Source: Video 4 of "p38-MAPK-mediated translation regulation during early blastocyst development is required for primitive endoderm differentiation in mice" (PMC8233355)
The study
The authors culture mouse preimplantation embryos (from F1 C57Bl6 × CBA/W parents) with drugs that block p38-MAPK or other signalling pathways, and examine blastocyst growth, cell fate in the inner cell mass, and protein synthesis.

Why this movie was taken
It is part of the live description of blastocysts under p38-MAPK inhibition. Embryos at E3.5 are cultured to E4.5 in KSOM medium with amino acids plus the p38-MAPK inhibitor SB220025 (the paper gives 20 µM as its working dose). This is the first set of 16 treated embryos; separate movies show vehicle (DMSO) controls. Images are greyscale, with no fluorescent marker. Layout: a 16-well dish, 4 × 4, one embryo per well; row numbers 1–4 are at the left. One image every 10 min for about 24 h; the printed clock runs from 2/11/20 12:06 PM to 2/12/20 12:16 PM. No scale bar.

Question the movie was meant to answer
How do the size, cavity and outward appearance of each blastocyst change over a day in the inhibitor, and does this differ from vehicle controls?

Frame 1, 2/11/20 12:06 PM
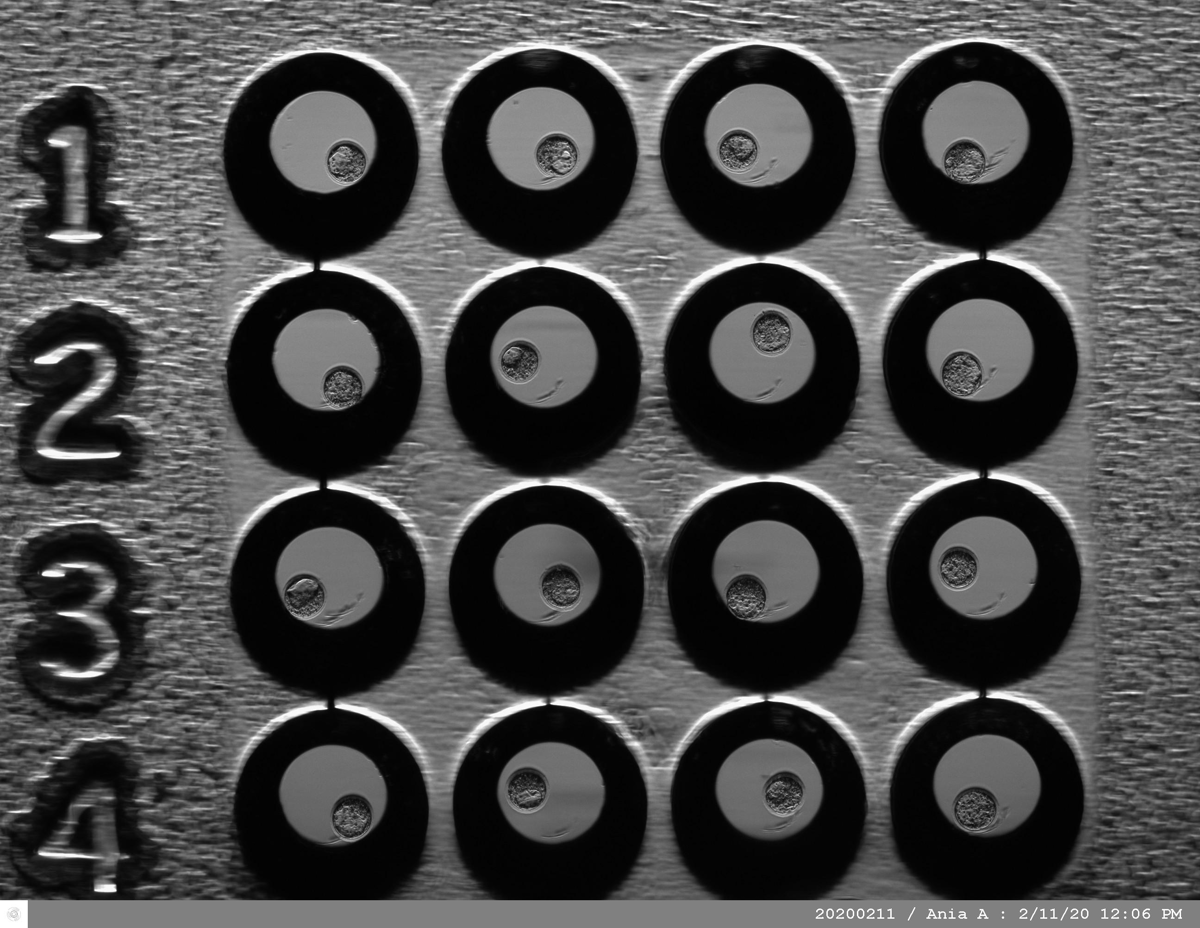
Each well holds a mouse embryo at about E3.5, when an outer epithelium, the trophectoderm, encloses the inner cell mass (ICM) inside a glycoprotein shell, the zona pellucida. From other work, trophectoderm cells pump sodium inward with basolateral Na+/K+-ATPase, water follows partly through aquaporins, and tight junctions hold the fluid in. The cavity (blastocoel) then swells, stretches the trophectoderm and thins the zona, while the ICM sorts into epiblast and primitive endoderm. p38-MAPK is a stress- and growth-factor-responsive kinase that has been linked to cavity filling and primitive endoderm differentiation. SB220025 blocks it here, so the test is whether embryos can still expand over the coming day; the controls are in separate movies.

At the start, the embryos are intact, rounded and similar in size, each nearly filling its zona, with a narrow gap still visible around several. Most look granular throughout, and few show a clear cavity; smoother patches in the first embryo of row 3 and the second embryos of rows 1 and 2 are probably small cavities. The group therefore seems to be at or just before early cavitation, before major expansion. Without a marker, and at this magnification, ICM fates cannot be read, and small cavities could be hidden by overlying cells.

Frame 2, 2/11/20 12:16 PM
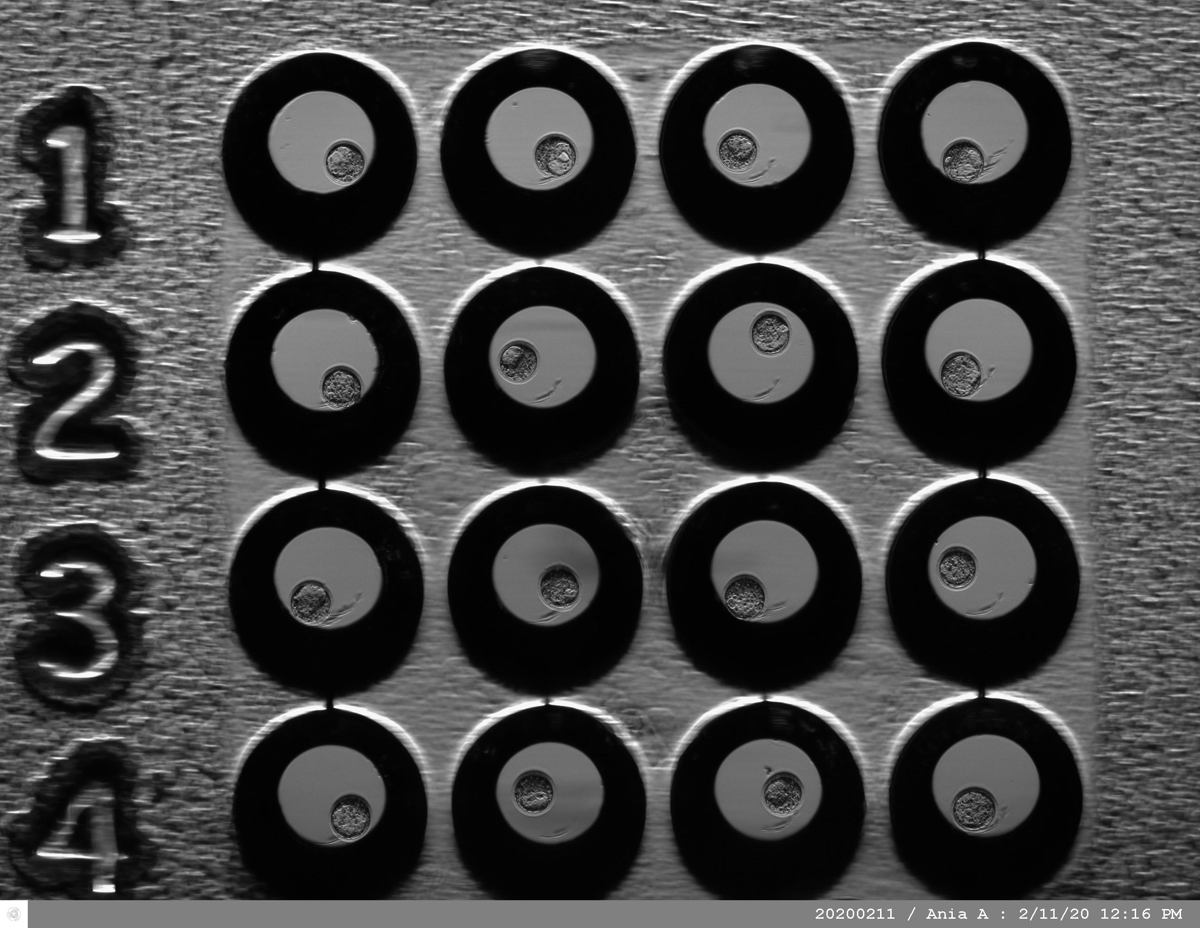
Most embryos hold their volume over these ten minutes, neither swelling nor shrinking measurably. That is expected, because the trophectoderm fills the blastocoel over hours, so this interval cannot yet show whether p38-MAPK inhibition slows filling. The likely small cavities in the second embryos of rows 1 and 2 persist.

The exception is the first embryo of row 3, whose smooth patch shrinks to a fainter, tilted remnant at one edge as the embryo shifts in its well. Its outer width stays the same, so it has probably rolled, tipping granular cells over part of the cavity. A small fluid loss is the alternative: in other work, blastocysts lose fluid within minutes when trophectoderm junctions leak, then refill. The second embryo of row 4 also slides a short way but keeps the same bright cleft, probably an early cavity, so it has turned little.

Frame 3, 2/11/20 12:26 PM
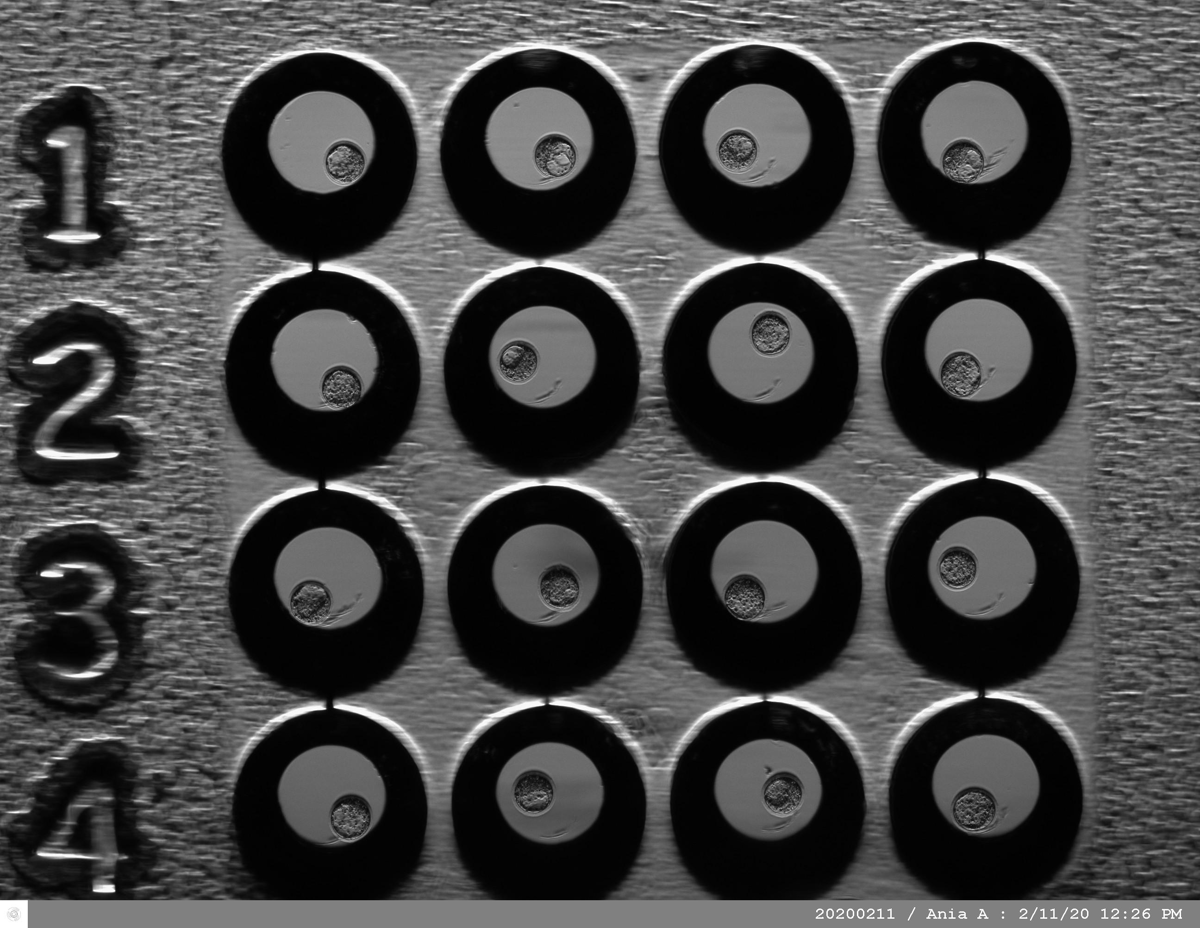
The trophectoderm of the second embryo in row 1 is already moving fluid inward: its bright pocket widens and merges with a neighbouring smooth area, and the whole embryo is slightly wider than at the start. Small pockets joining into one cavity would fit early blastocoel formation. In the other embryos any swelling is too small to be sure of after twenty minutes, and none collapses, so the effect of p38-MAPK inhibition cannot be judged yet.

The first embryo of row 3 stays in place and keeps a faint lighter area at its edge, so its cavity was probably tilted partly out of view rather than emptied. The second embryo of row 2 keeps its cavity, and the cleft in the second of row 4 persists.

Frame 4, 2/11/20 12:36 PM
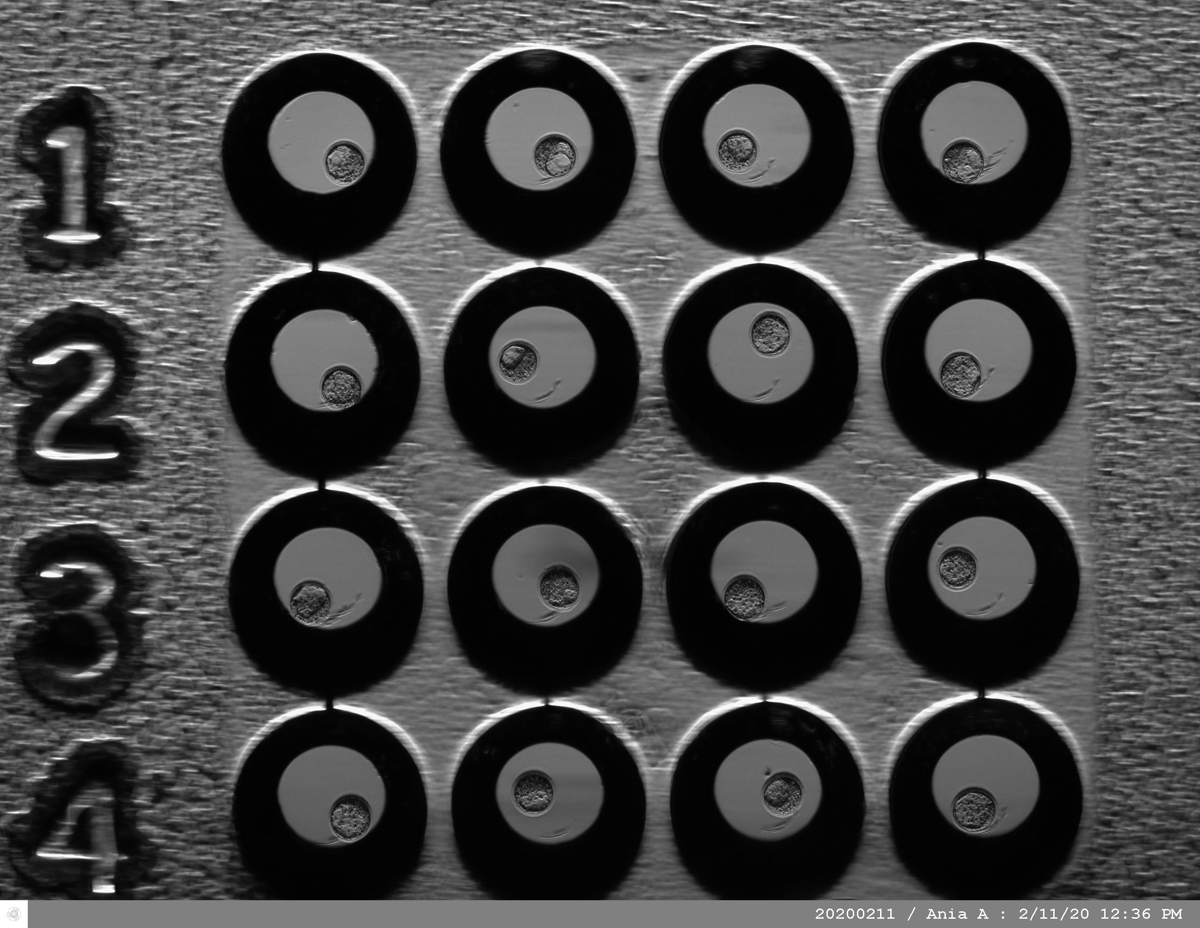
The second embryo of row 1 keeps filling: its smooth pocket is clearly broader again, and the embryo is now about 3% wider than at the start. Growth in both the cavity and the whole embryo points to net fluid entry behind sealed junctions rather than to a change of view. The p38-MAPK inhibitor has therefore not stopped trophectoderm transport in this embryo half an hour into the recording.

The cavity of the second embryo of row 2 also looks slightly larger, while the other embryos change too little to judge. The first embryo of row 3 has not moved and keeps its lighter edge, with no clear reopening of the broad smooth patch, so partial rolling remains the simplest account of its earlier change.

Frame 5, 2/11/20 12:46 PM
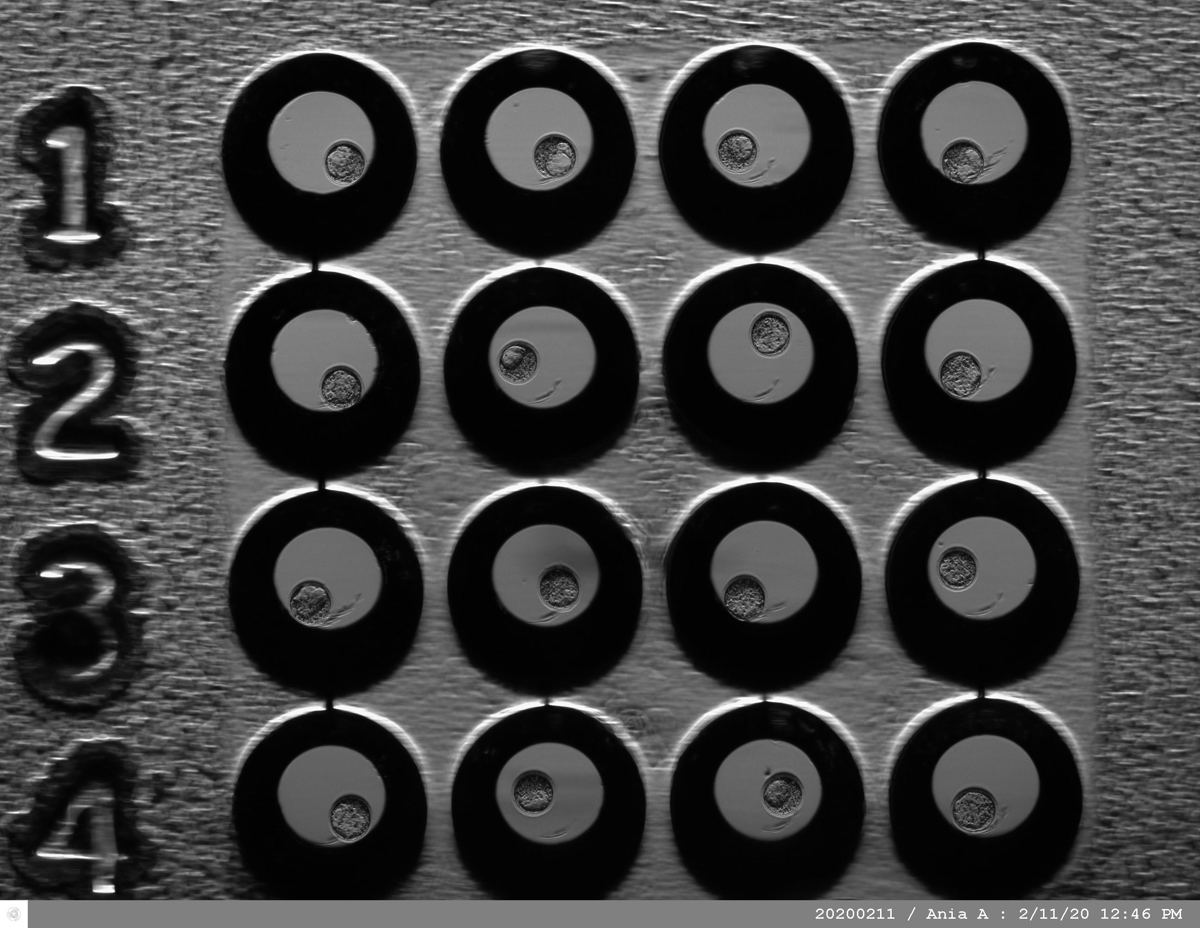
Several trophectoderm layers are now gaining fluid slowly, so net blastocoel filling is under way despite p38-MAPK inhibition. The cavity in the second embryo of row 1 keeps broadening, and the embryo is about 4% wider than at the start. The cavities of the second embryos of rows 2 and 4 also look broader. The changes in these last two embryos over ten minutes are near the limit of what can be seen, but they continue the same trend.

In the first embryo of row 3 the lighter area along the upper edge is a little more distinct. That could be the cavity enlarging beneath its cells or a slight rotation. No embryo has collapsed, so the junctions are holding so far; whether this pace is slower than normal cannot be told from treated embryos alone.

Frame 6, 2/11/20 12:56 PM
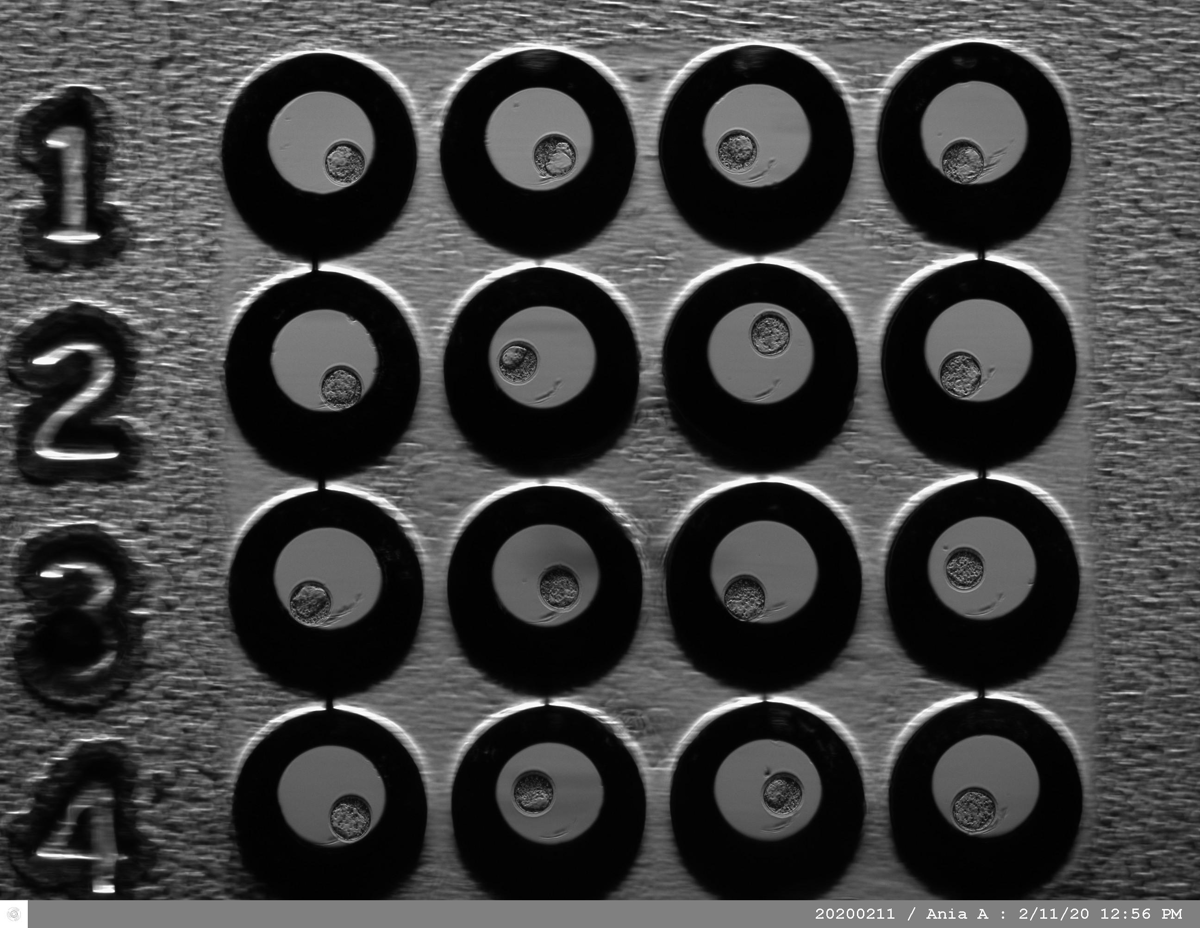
The blastocoel keeps filling in a few embryos. The second embryo of row 1 now has a large smooth cavity and is about 5% wider than at the start, and the cavity of the second embryo of row 2 has broadened too. The group as a whole is slightly larger than at noon, so pumping and sealing work in the p38-MAPK inhibitor, though the gain is small.

The fourth embryo of row 3 moves a short way across its well together with its zona, while its diameter and the gap beneath the zona stay the same. Preimplantation embryos have no means of crawling inside the zona, so this is probably passive drift or rolling, and its slightly altered surface grain needs no cell rearrangement. The lighter edge of the first embryo of row 3 persists, which fits a cavity that was tilted rather than lost.

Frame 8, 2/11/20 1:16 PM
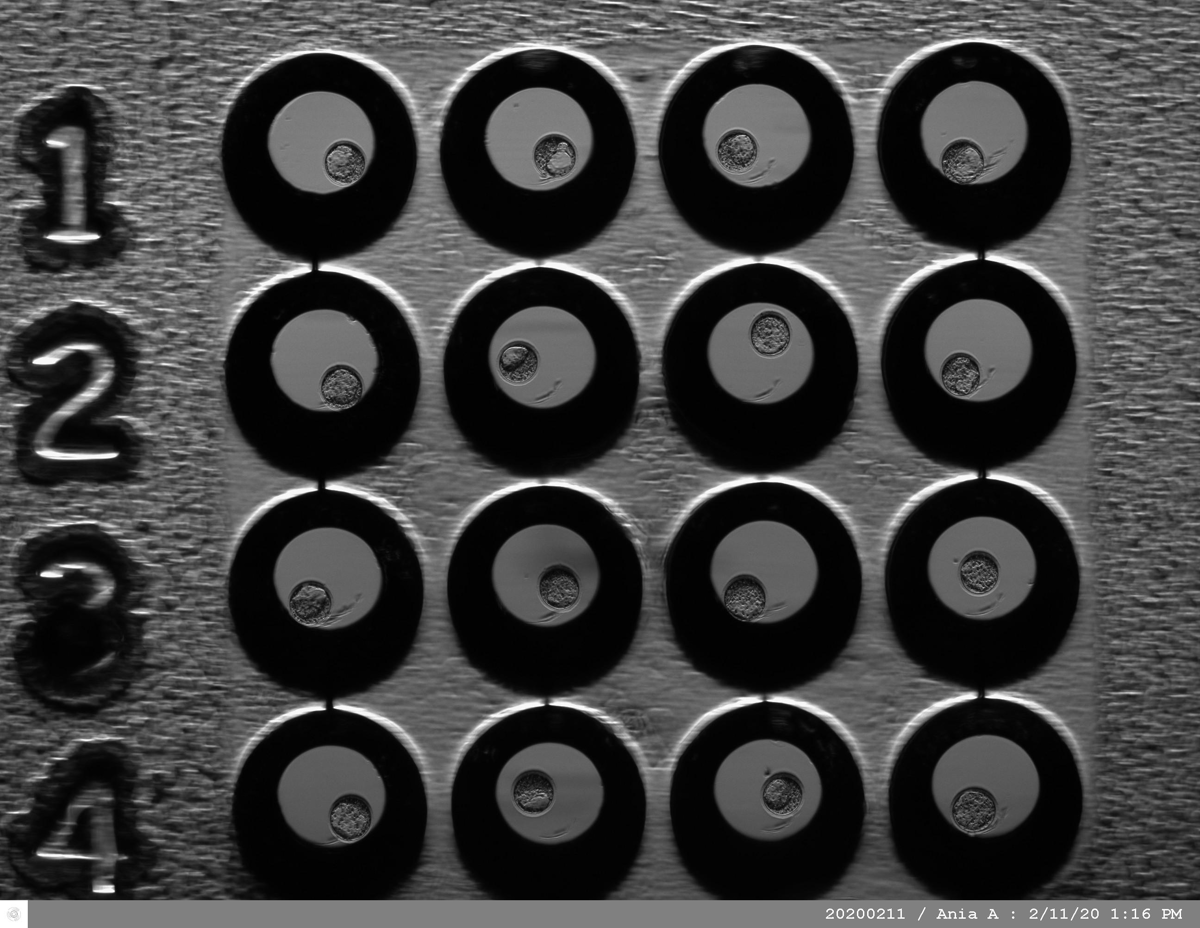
The trophectoderm keeps adding fluid in much of the group: by 70 minutes the embryos average about 3% wider than at the start. The cavity of the second embryo of row 1 now occupies roughly half of its face, and that of the second embryo of row 2 has grown with it. In the first embryo of row 3 the smooth area along the upper edge is broadening while the embryo stays put, so its cavity is enlarging or coming back into view.

The fourth embryo of row 2 is the first to go the other way. It starts to narrow in the last ten minutes, as a small junctional leak or contraction of its cells would cause.

The fourth embryo of row 3 drifts again toward the middle of its well with its zona; its unchanged size fits passive displacement.

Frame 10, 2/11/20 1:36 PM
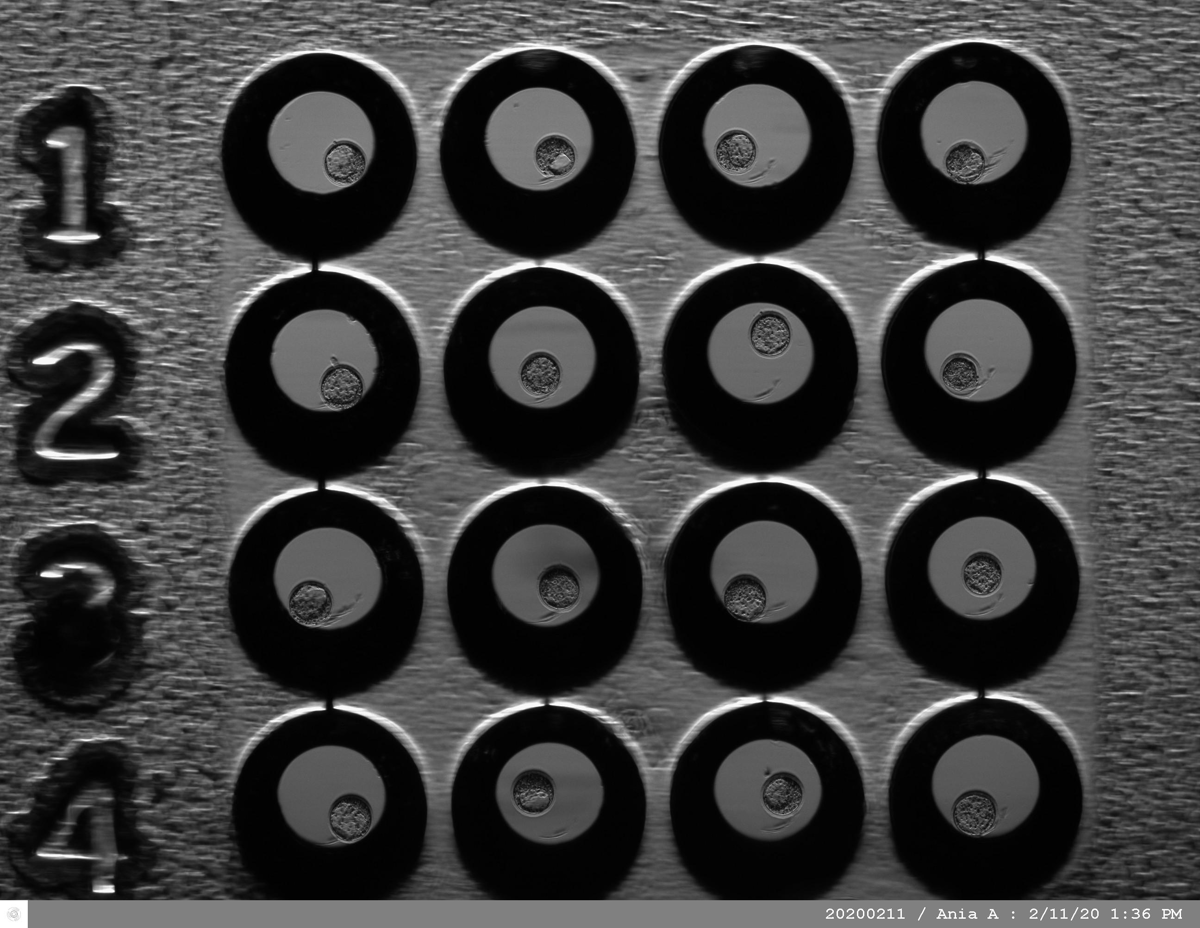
Several trophectoderm layers abruptly lose fluid after an hour of slow filling. The second embryo of row 1 shrinks by about 5% in width within ten minutes as its large cavity falls to a small pocket. The fourth embryo of row 2 finishes a contraction that leaves a wide gap beneath its zona, and the fourth embryos of rows 1 and 4 narrow by 1:36 PM. A junctional leak or actomyosin contraction fits this speed; weaker pumping would act more slowly.

The second embryo of row 2 loses its smooth patch too, but as it travels across its well and without shrinking, so rolling that turned the cavity out of view is the simplest reading.

The first embryo of row 2 keeps enlarging, and a small bud appears outside its zona at 1:26 PM and lengthens. Smaller buds start on the first embryo of row 1 and the third of row 2, also growing. Rising pressure may be pushing cell material through openings in the zona, perhaps left by sperm: fertilized mouse embryos leak cytoplasm through such a breach when swollen osmotically (PMC5911372).

